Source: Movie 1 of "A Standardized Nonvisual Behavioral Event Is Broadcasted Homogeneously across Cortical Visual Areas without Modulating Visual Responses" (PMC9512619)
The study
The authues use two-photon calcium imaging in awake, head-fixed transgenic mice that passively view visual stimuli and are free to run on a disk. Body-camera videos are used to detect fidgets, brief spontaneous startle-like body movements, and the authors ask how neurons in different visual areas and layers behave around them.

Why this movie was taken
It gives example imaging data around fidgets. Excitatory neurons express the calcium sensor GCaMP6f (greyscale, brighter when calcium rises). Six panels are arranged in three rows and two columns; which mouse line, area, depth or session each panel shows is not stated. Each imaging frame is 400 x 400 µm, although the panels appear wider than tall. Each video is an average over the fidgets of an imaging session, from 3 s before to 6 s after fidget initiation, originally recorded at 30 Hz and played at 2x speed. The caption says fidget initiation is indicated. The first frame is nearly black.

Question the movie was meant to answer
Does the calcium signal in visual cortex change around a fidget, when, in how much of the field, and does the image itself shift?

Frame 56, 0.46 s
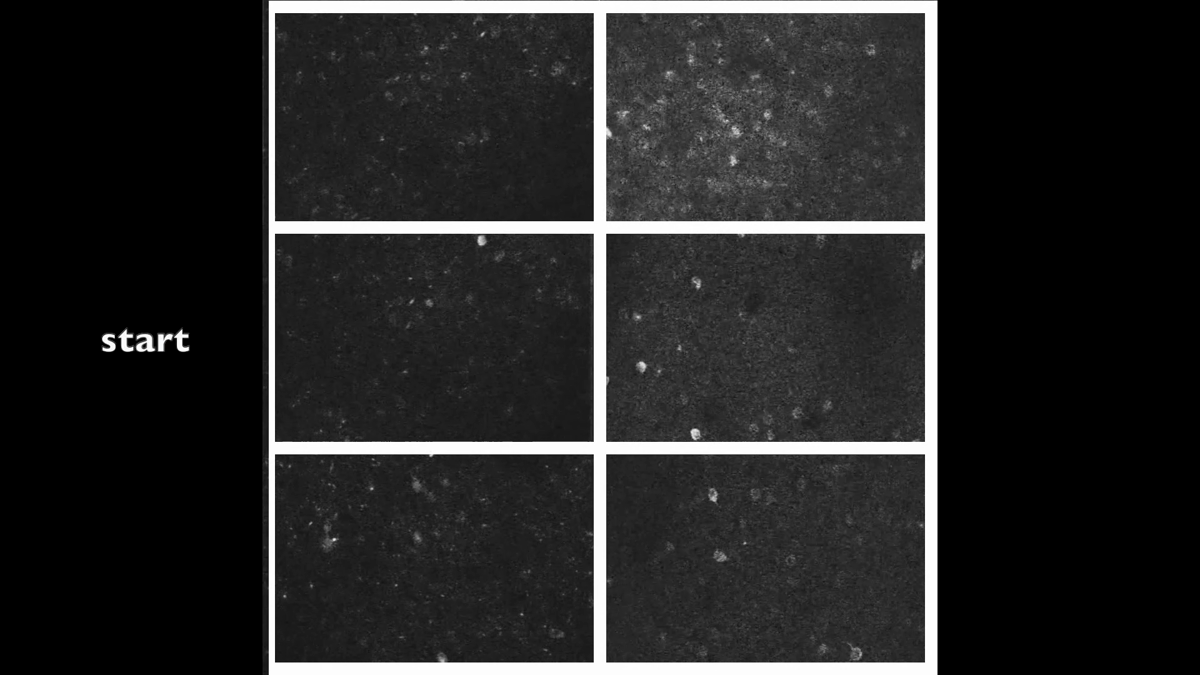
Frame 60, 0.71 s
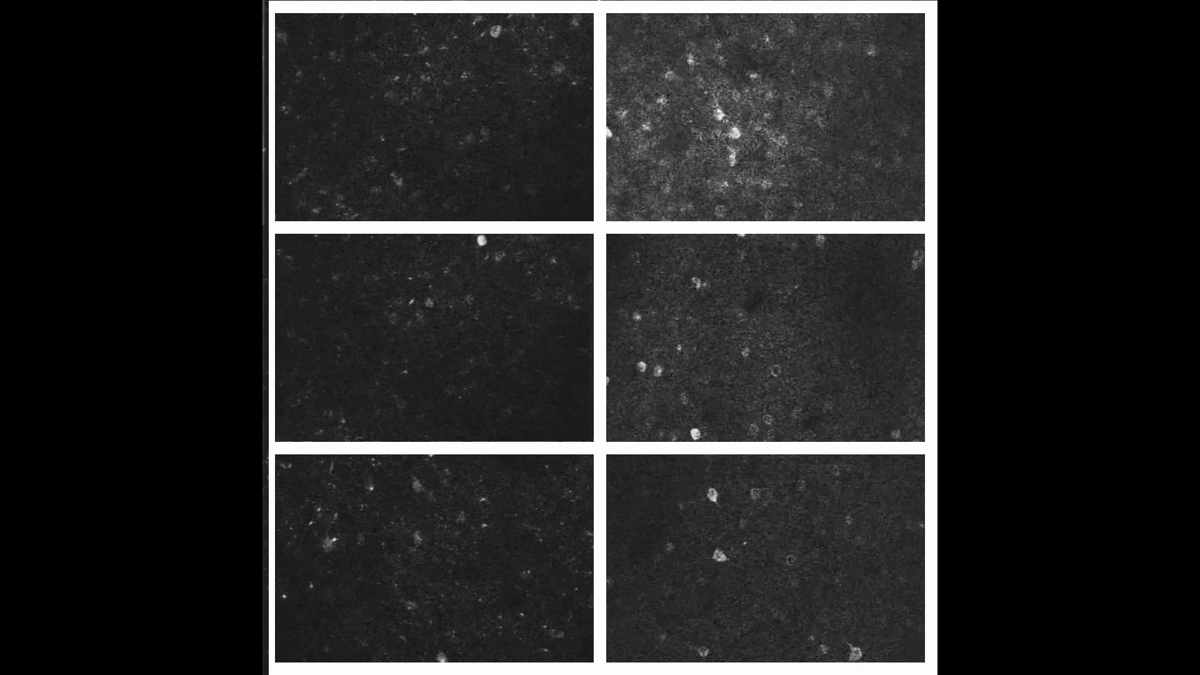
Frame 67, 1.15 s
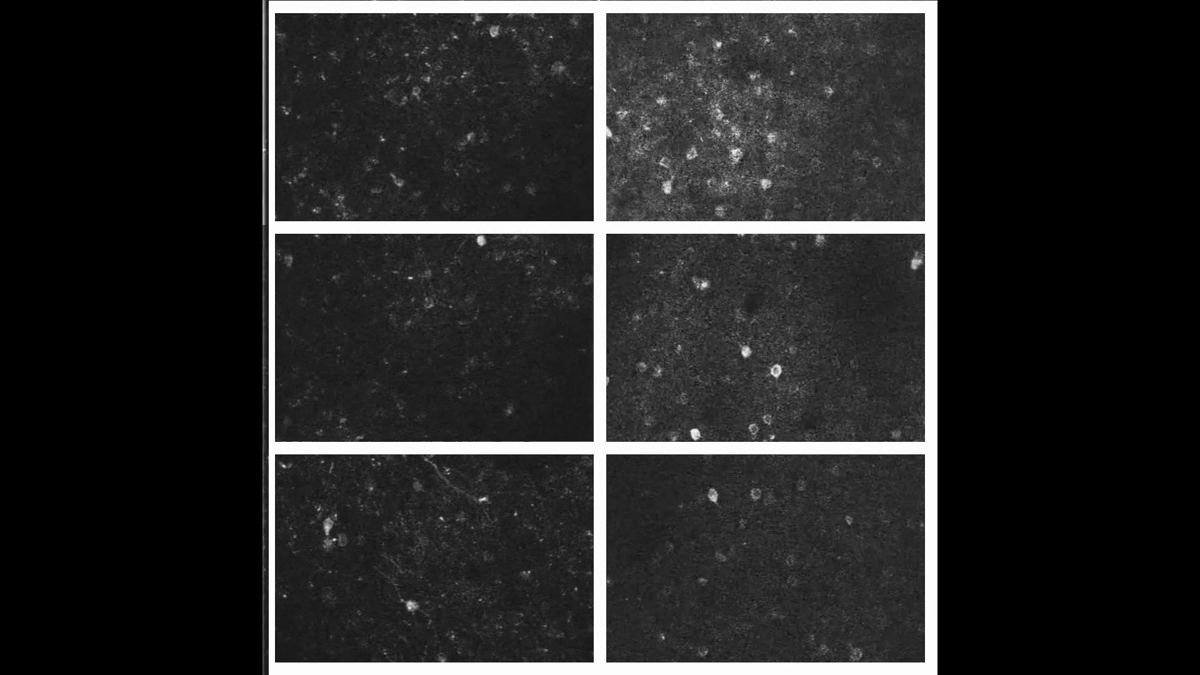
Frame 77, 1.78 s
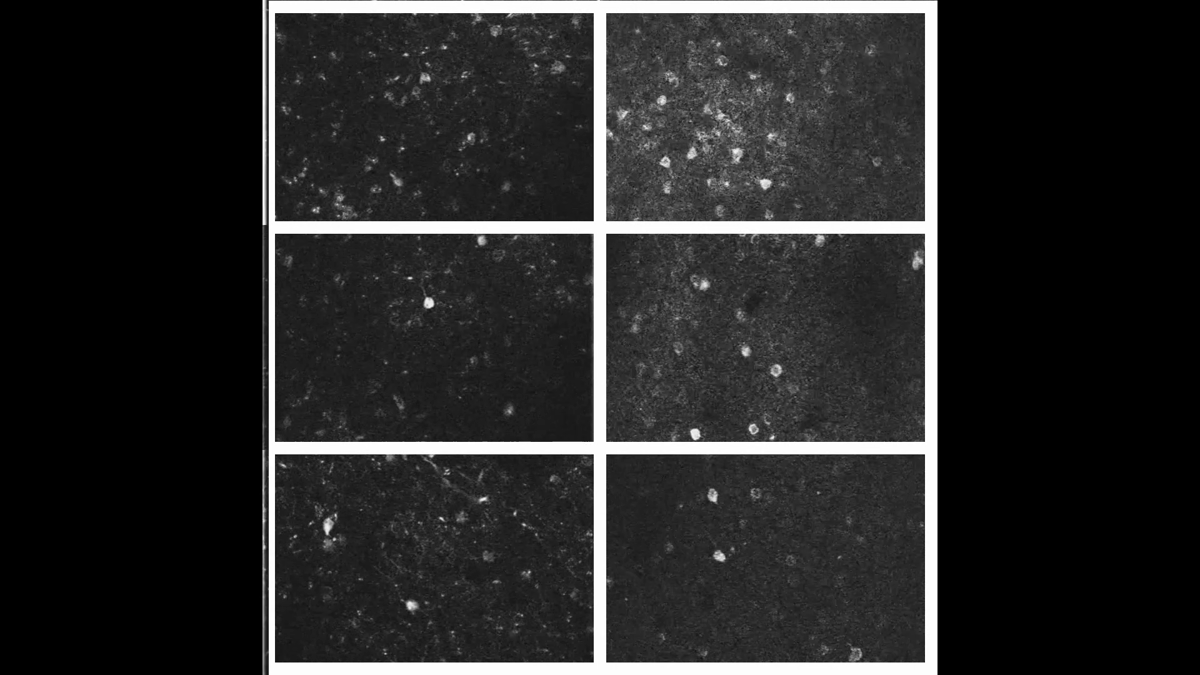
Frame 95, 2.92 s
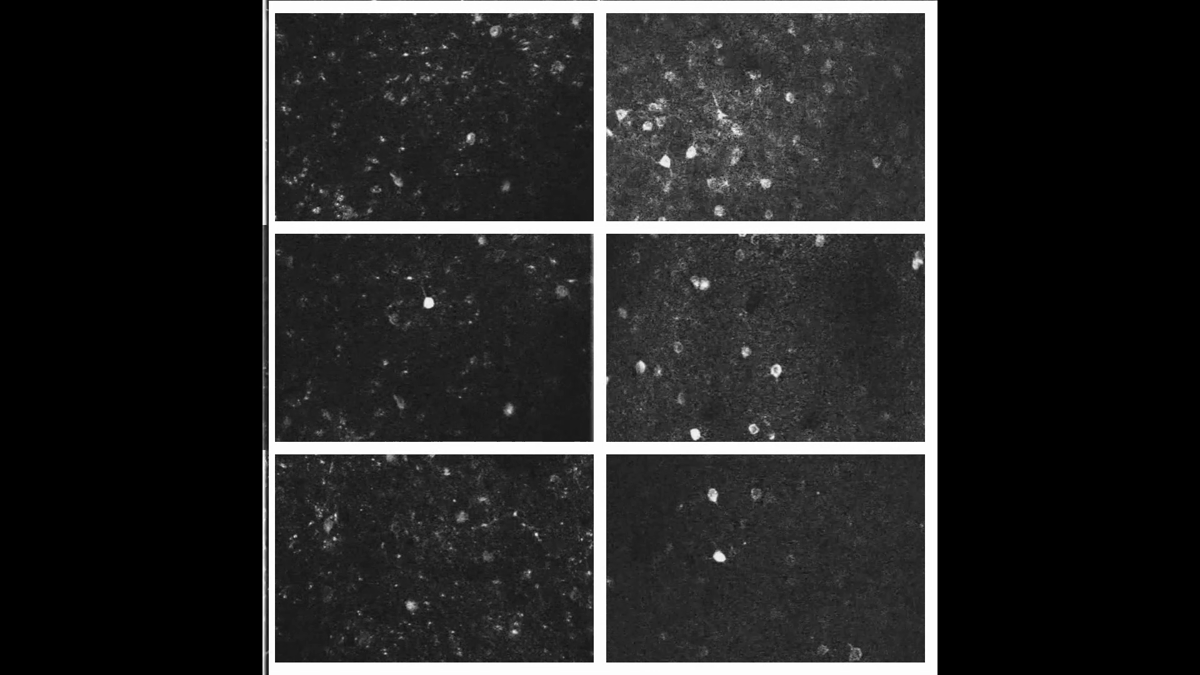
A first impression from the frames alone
Seconds-long population activation after a brief startle-like movement. Seen: cells and weakly the neuropil rise within a fraction of a second of initiation, steepen near 1 s, and much of the tissue is still raised at 6 s, with no comparable level before the fidget. Known: GCaMP6f decays within hundreds of milliseconds, so sensor kinetics alone cannot hold the signal. Inference: the fidget may mark a lasting state change (arousal, onset of running) rather than trigger one short motor-related burst. Averaged bouts with different delays could also look like a plateau.

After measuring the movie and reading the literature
Visual cortex stays active seconds after fidgets
After a mouse makes a brief startle-like fidget, five of six imaged patches of visual cortex brighten over about a second and about half of the cell-like spots already visible there are still brighter six seconds later, a prolonged response that the paper itself describes and plots.

What could not be tested comes first. This movie averages a session's fidgets, without running, pupil or single-trial data, so it cannot say whether one fidget starts a lasting state.

The first reader's observation is sound. In five of six fields the mean is flat from about 1.75 s before the fidget, leaves baseline within about 0.3 s of the nominal start, rises most steeply at 0.6-1.0 s and holds 45-99% of its peak at 6 s. Among 283 spots chosen only from pre-fidget frames, 153 (54%) are brighter at 1-3 s, 15 are dimmer, and 121 of the 153 are still brighter at 5-6 s; 16 pass the threshold by chance in the baseline. An earlier count of 74% was inflated by picking spots after the fidget. The middle-right field is weak by the stricter count, 6 of 29, though its area and mean rise clearly. The lower-right field is nearly silent. Diffuse brightening reaches even dark structures, so part of the weak neuropil rise is out-of-focus light.

Artefacts are an unlikely cause. Lateral shift stays within a quarter pixel, almost nothing saturates and at most 0.5% of area dims. Axial movement is less firmly excluded. Fine texture changes after the fidget, in one field by more than a 1.5-pixel shift would give. The change follows the calcium level (r 0.81-0.98) and builds over about a second, as active cells would do, but the test does not separate the two.

The kinetic argument holds: with decay constants of 0.4-1.0 s, late input remains 0.47-2.07 of early input. Yet the response is no uniform plateau. Cells rise at widely different times, two fields are falling by 6 s, and 32 of 153 early risers are back below threshold.

Continued movement is the strongest rival for the late part. About 20-30% of video frames are labelled fidget, and I found no exclusion of later fidgets or running in the Methods passages read. The paper's stable per-cell responses and 4% overlap with running modulation argue against it but do not test the late phase.

The finding is the paper's own. It calls responses 'robust and prolonged', defines Active neurons as keeping their increase throughout the post-fidget period, and plots them to about 5 s in Figure 3b-d. Related work links small movements to auditory cortex, V1 and neuromodulatory axons. Only the counts for these fields are added, so interest is low.

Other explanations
1. Continued fidgeting, whisking or running in the window, or bouts at different delays smeared by averaging. For: many fidget frames; late courses differ between fields and cells. Against, from the paper: per-cell responses stable across trials; only 4% of running-modulated cells were fidget-modulated. Untestable here; about 40% as main cause of the late part.
2. Axial movement. Not excluded by the texture test: fine texture changes after the fidget (all-pixel correlation 0.83-0.89 to 0.58-0.72 in the five fields by 1-2 s), and in less-responsive pixels the lower left falls to 0.53-0.57, below its own 1.5 px shift control of 0.64. Against: texture loss follows the calcium level (r 0.81-0.98), as active cells would also cause; it builds over ~1 s and persists; more spots rise than dim (153 v 15 of 283); area dims <=0.5%. About 5%.
3. Stimulus locked to fidgets. For: more fidgets during gratings (Fig 2b). Against: all fidgets were used irrespective of stimulus timing; no direct test. About 10%.
4. Slow sensor decay: against, deconvolution. About 3%.
5. Display, compression or drift. Compression gives a 15-frame pulse and an early false rise. Against: flat baseline from -1.75 s and a nearly flat sixth field. About 1%.

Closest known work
Nearest: PMC9512619 (source, opened): same data, same result. New beyond it: only the counts for these six example fields.
PMC13326863 (passages opened): mouse auditory cortex; brief spontaneous whisking with whole-body twitches and no running, pupil dilation peaking ~0.5 s later, represented by a subset of neurons. Differs: auditory cortex; no seconds-long plateau in the passages read.
PMC9905016 (passages opened): mouse V1; sound-evoked activity predicted by small body movements, some startle-like. Differs: sound trigger, spikes.
PMC10238096 (passages opened): cholinergic and noradrenergic cortical axons at twitch, whisk and walk; cholinergic activity sustained in long bouts, decaying over 1-2 s after movement ends. A possible mechanism, not the same cells.
PMC5883328 (passages opened): arousal in V1 gives depolarisation then hyperpolarisation, which does not by itself predict a lasting excitatory plateau.

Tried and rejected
Travelling wave of recruitment: half-rise time against position gave |rho| <=0.2 in the five fields (lower left x: rho 0.197, p 0.023, one of ten tests, uncorrected); lower right rho 0.43-0.47 rests on 22 weak spots. Lateral motion, saturation and baseline drift: rejected. Axial shift: two texture tests, the first unfavourable in the lower left, the second following calcium; inconclusive. My first cell count (74% up) was inflated by picking spots after the fidget; the pre-selected count is 54%. Pre-fidget ramp: small and uneven, label timing blurred, not pursued.

